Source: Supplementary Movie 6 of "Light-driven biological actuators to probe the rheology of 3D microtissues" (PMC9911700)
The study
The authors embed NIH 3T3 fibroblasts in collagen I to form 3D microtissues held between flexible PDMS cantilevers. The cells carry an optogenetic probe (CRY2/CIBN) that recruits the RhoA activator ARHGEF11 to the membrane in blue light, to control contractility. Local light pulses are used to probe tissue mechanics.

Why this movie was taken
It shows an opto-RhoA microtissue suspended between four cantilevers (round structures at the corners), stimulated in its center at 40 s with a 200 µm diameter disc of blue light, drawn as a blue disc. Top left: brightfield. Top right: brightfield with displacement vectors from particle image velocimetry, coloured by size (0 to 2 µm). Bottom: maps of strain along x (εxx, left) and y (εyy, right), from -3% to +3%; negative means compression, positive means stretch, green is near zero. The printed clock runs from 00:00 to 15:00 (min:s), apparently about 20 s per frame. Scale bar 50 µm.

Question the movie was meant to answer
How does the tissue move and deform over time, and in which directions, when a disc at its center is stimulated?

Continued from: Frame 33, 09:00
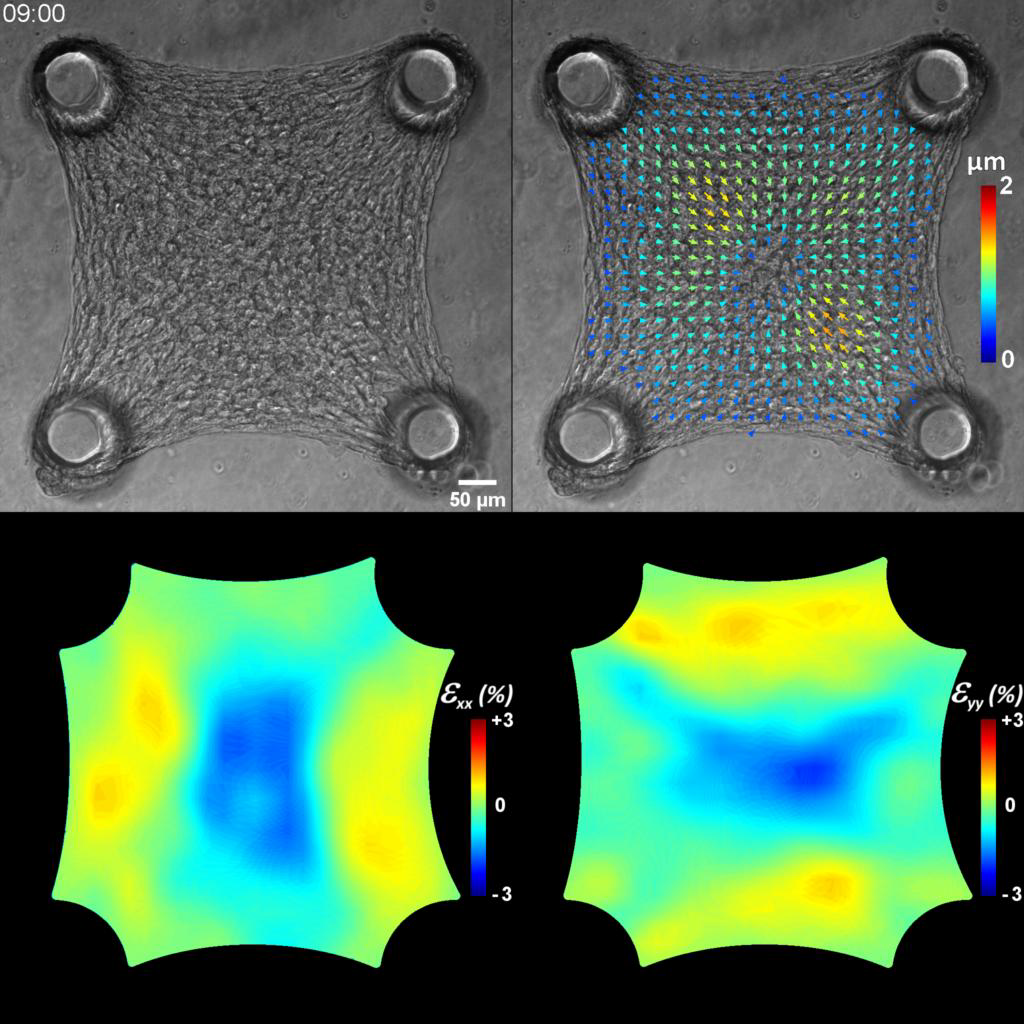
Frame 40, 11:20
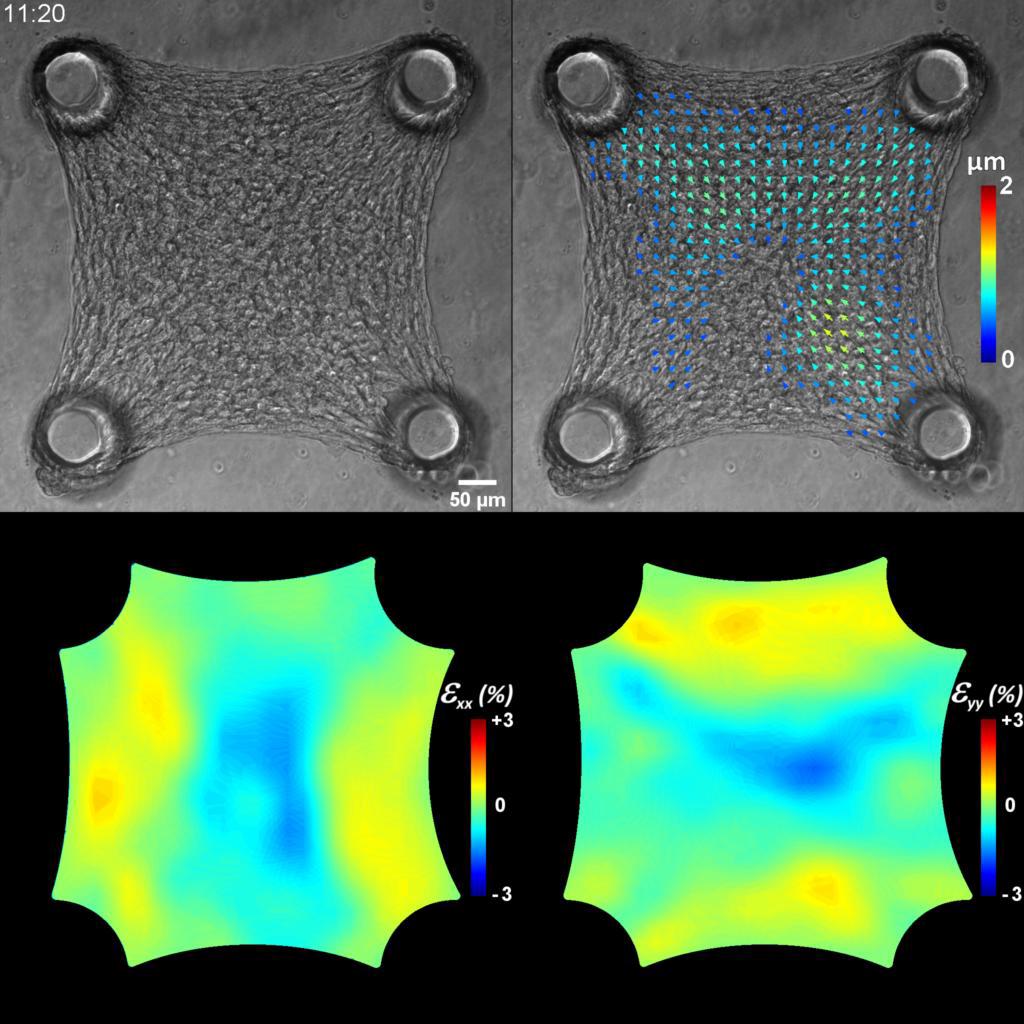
The lit core continues its slow release, with about half of its peak compression now gone: its average shortening is a little under 1% along each axis, and the strongest falls to about 1.3% along x and nearly 1.6% along y. The largest inward motion drops to about 1.2 µm. The loss stays gradual from step to step, consistent with actomyosin tension decaying slowly after RhoA signalling fades, slowed further by viscous cells and matrix.

What remains is increasingly uneven. X-compression shrinks to a narrow off-centre strip and y-compression to the same persistent spot beside the centre, so these regions probably keep more contractility or recoil more slowly. In one corner quadrant, motion is largely too small to draw, while the opposite half still points inward. The four posts share a common shift of about 0.1 µm, so a small whole-sheet drift adds to this imbalance; strain is insensitive to such drift and still shows patchy recovery.

The outer stretched bands soften in a few spots but mostly persist, so the unlit tissue still lags behind the core.

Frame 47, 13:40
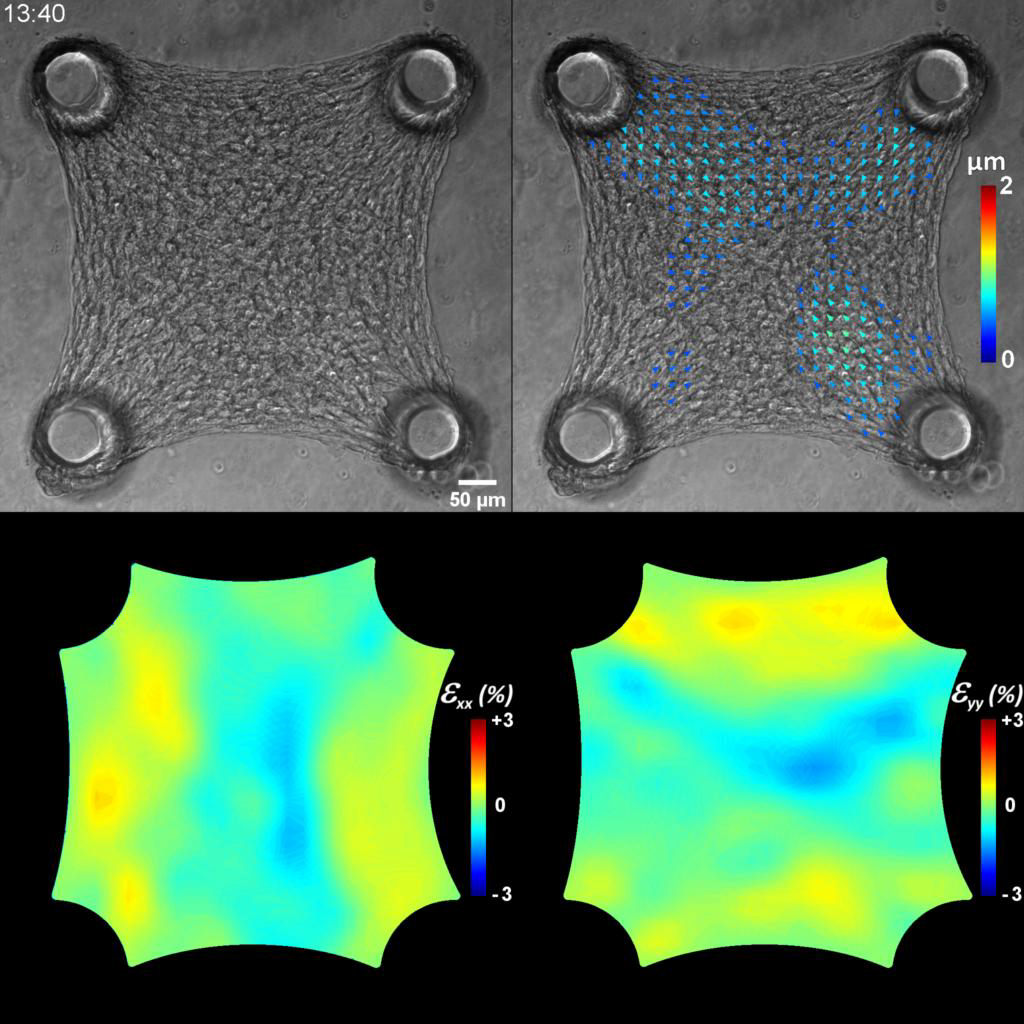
The lit core keeps relaxing slowly, but 13 min after the pulse it still holds about a third of its peak compression. Its average shortening is near 0.7% along both axes, with the strongest spots at about 1% along x and 1.2% along y, and the largest inward motion falls to about 0.9 µm. Motion is now mostly confined to the two diagonal patches and the tissue between one of them and the next post, although its extent rises and falls between frames, as expected from small whole-sheet drift. Residual myosin activity or slow viscous recoil could sustain what remains; the maps show deformation, not force, so they cannot separate the two.

The y-compression beside the centre weakens, while a second spot nearer one free edge holds at about 1%. This spot lies outside the 200 µm disc but is not new: that tissue was already compressed by about 0.5% at 01:00, on the flank squeezed by the contraction, and it has not let go since. It therefore looks like a set left by the pull, perhaps because cells and collagen rearranged there, rather than a fresh contraction. The free edges are back near their starting line, yet the stretched bands beside them only partly soften, most clearly below the core and on one side, so recovery of the surroundings is patchy.

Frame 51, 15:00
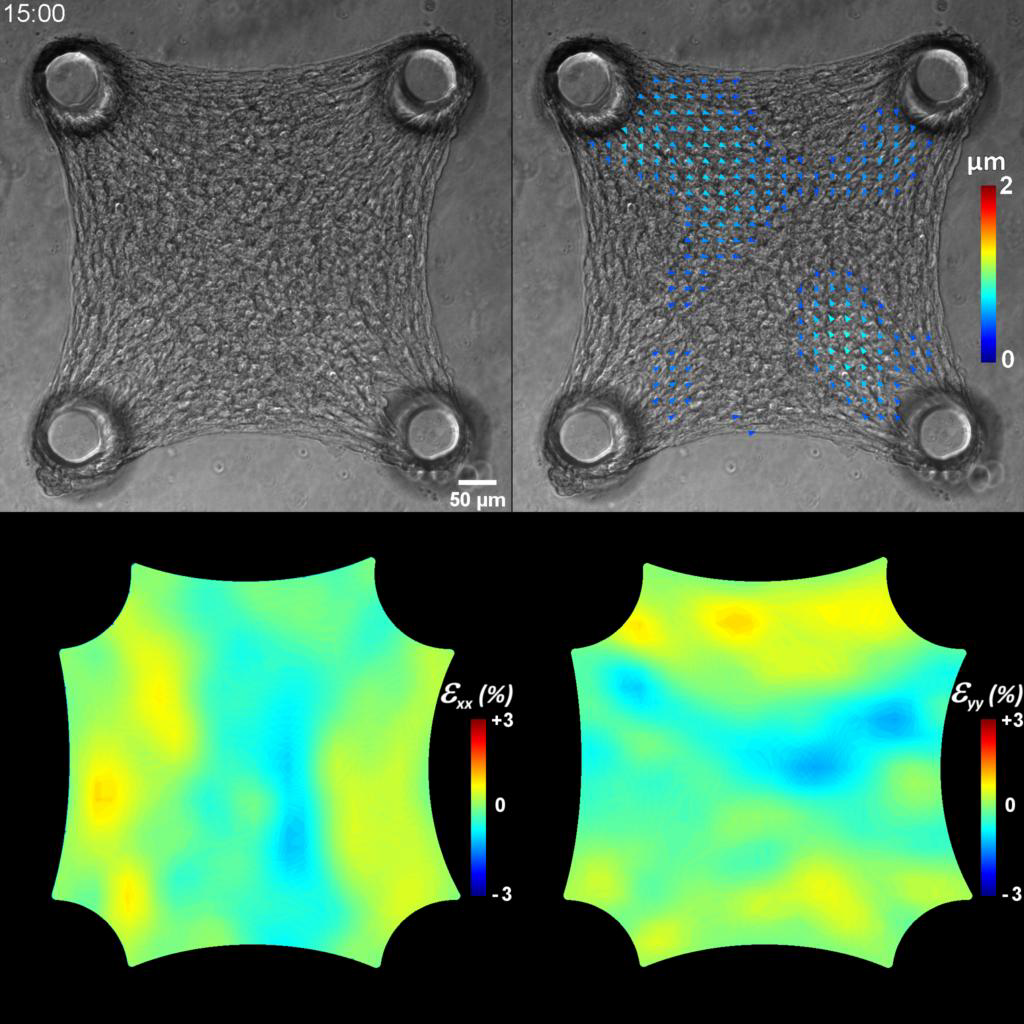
The tissue is still relaxing, but so slowly that it barely changes over these 80 s, and more than 14 min after the pulse it has not returned to its starting shape. The x-compressed strip thins at its upper end, leaving a weak focus of about 1% near the disc's lower margin. The y-compression beside the centre eases until it about matches the spot near the free edge, which hardly changes. Since that outer spot formed with the contraction but has not followed the core's release, a lasting rearrangement of cells or matrix explains it better than a pull that is still fading. Fibroblast traction is known to remodel collagen gels irreversibly [PMC5635002].

Inward motion stays below about 0.9 µm, strongest along the same diagonal, and the stretched bands above and to the sides persist although the cantilevers have sprung back to their resting spacing. The fast rise and long, incomplete recovery could reflect RhoA-driven myosin activity that decays slowly, viscous recoil, or some lasting remodelling of collagen and adhesions. A longer recording, or an unstimulated tissue, would be needed to separate lasting deformation from spontaneous drift.

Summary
Fibroblasts and collagen form a sheet under resting actomyosin tension, anchored to four flexible posts. Blue light should recruit ARHGEF11 through CRY2–CIBN and activate RhoA, so the lit disc acts as a local motor that strains its surroundings. The tissue is steady until the pulse at 00:40. By 01:00 the core has shortened by about 0.8% along x and y and is drawing tissue inward from all sides. Its average compression reaches about 1.5% by 02:00 and levels off near 2% from 03:40 to 05:00, with local maxima of 2.5% and inward displacement near 2 µm, while unlit tissue stretches by up to about 1%. The posts bend inward by only 0.2 to 0.3 µm, so the sheet itself absorbs most of the shortening. By 06:40 the core is slowly relaxing, probably as RhoA signalling decays and myosin activity and tissue viscosity delay recoil. It loses half its compression by about 11:00. At 15:00 it keeps 25 to 30%, with roughly 1% locally, displacement is below about 0.9 µm, and the posts are back at their resting spacing. Brightfield shows neither signalling nor force, so the molecular steps are inferred from other work.

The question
The tissue moves inward from all sides toward a nearly still centre, and the core shortens about equally along x and y. Outside it, tissue stretches toward the disc, along x at the sides and along y above and below, while compressed zones extend at right angles to these stretches. In the companion recording of the same sheet lit at one side (Supplementary Movie 7), compression is unequal along the two axes, so the near-isotropic response belongs to the centre. Contraction builds within minutes (01:00, 02:00, 04:20), and recovery is slower, patchy and incomplete (06:40 to 15:00). The movie answers clearly for the direction and timing of contraction. It answers only partly for recovery: without an unstimulated control or longer recording, lasting deformation cannot be fully separated from drift. It shows in-plane motion in one tissue.

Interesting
1. Stretch lags and outlasts the core's compression. The core peaks at 04:20, but the stretched bands peak between 06:20 and 08:00 and keep about half to four fifths of their peak at 15:00, when the core has lost about 70 to 75%. The free edges recoil ahead of the core, which helps keep the bands drawn out. A half-lit tissue in the same study (Supplementary Movie 4) also keeps its stretch after compression fades, so a viscoelastic response is more likely than chance drift. Creep and edge-strand tension remain to be separated; local pulses with added collagen crosslinking, or after cutting the edge strands, would help.

2. The largest displacements lie in two patches on one diagonal from 02:00 onward. The patches sit on opposite sides of the core and both move inward, which whole-sheet drift cannot produce. Uneven stiffness, fibre alignment or probe level is likely. Repeating pulses in the same tissue, then mapping collagen, actin and probe, would test this.

3. Two pockets of y-compression near two post-side margins, outside the disc, appear with the contraction at 01:00 and never release, ending at about 0.8 and 1%. Because they start with the pulse, a lasting set of cells or collagen squeezed beside the disc is more likely than late spontaneous contraction; weak activation by scattered light is possible. Confidence is moderate, because strain in the far unlit half of the sheet in Movie 7 wanders by up to about 0.6 to 0.7% by 15 min. A RhoA activity sensor with sham-lit and probe-free tissues would distinguish them.

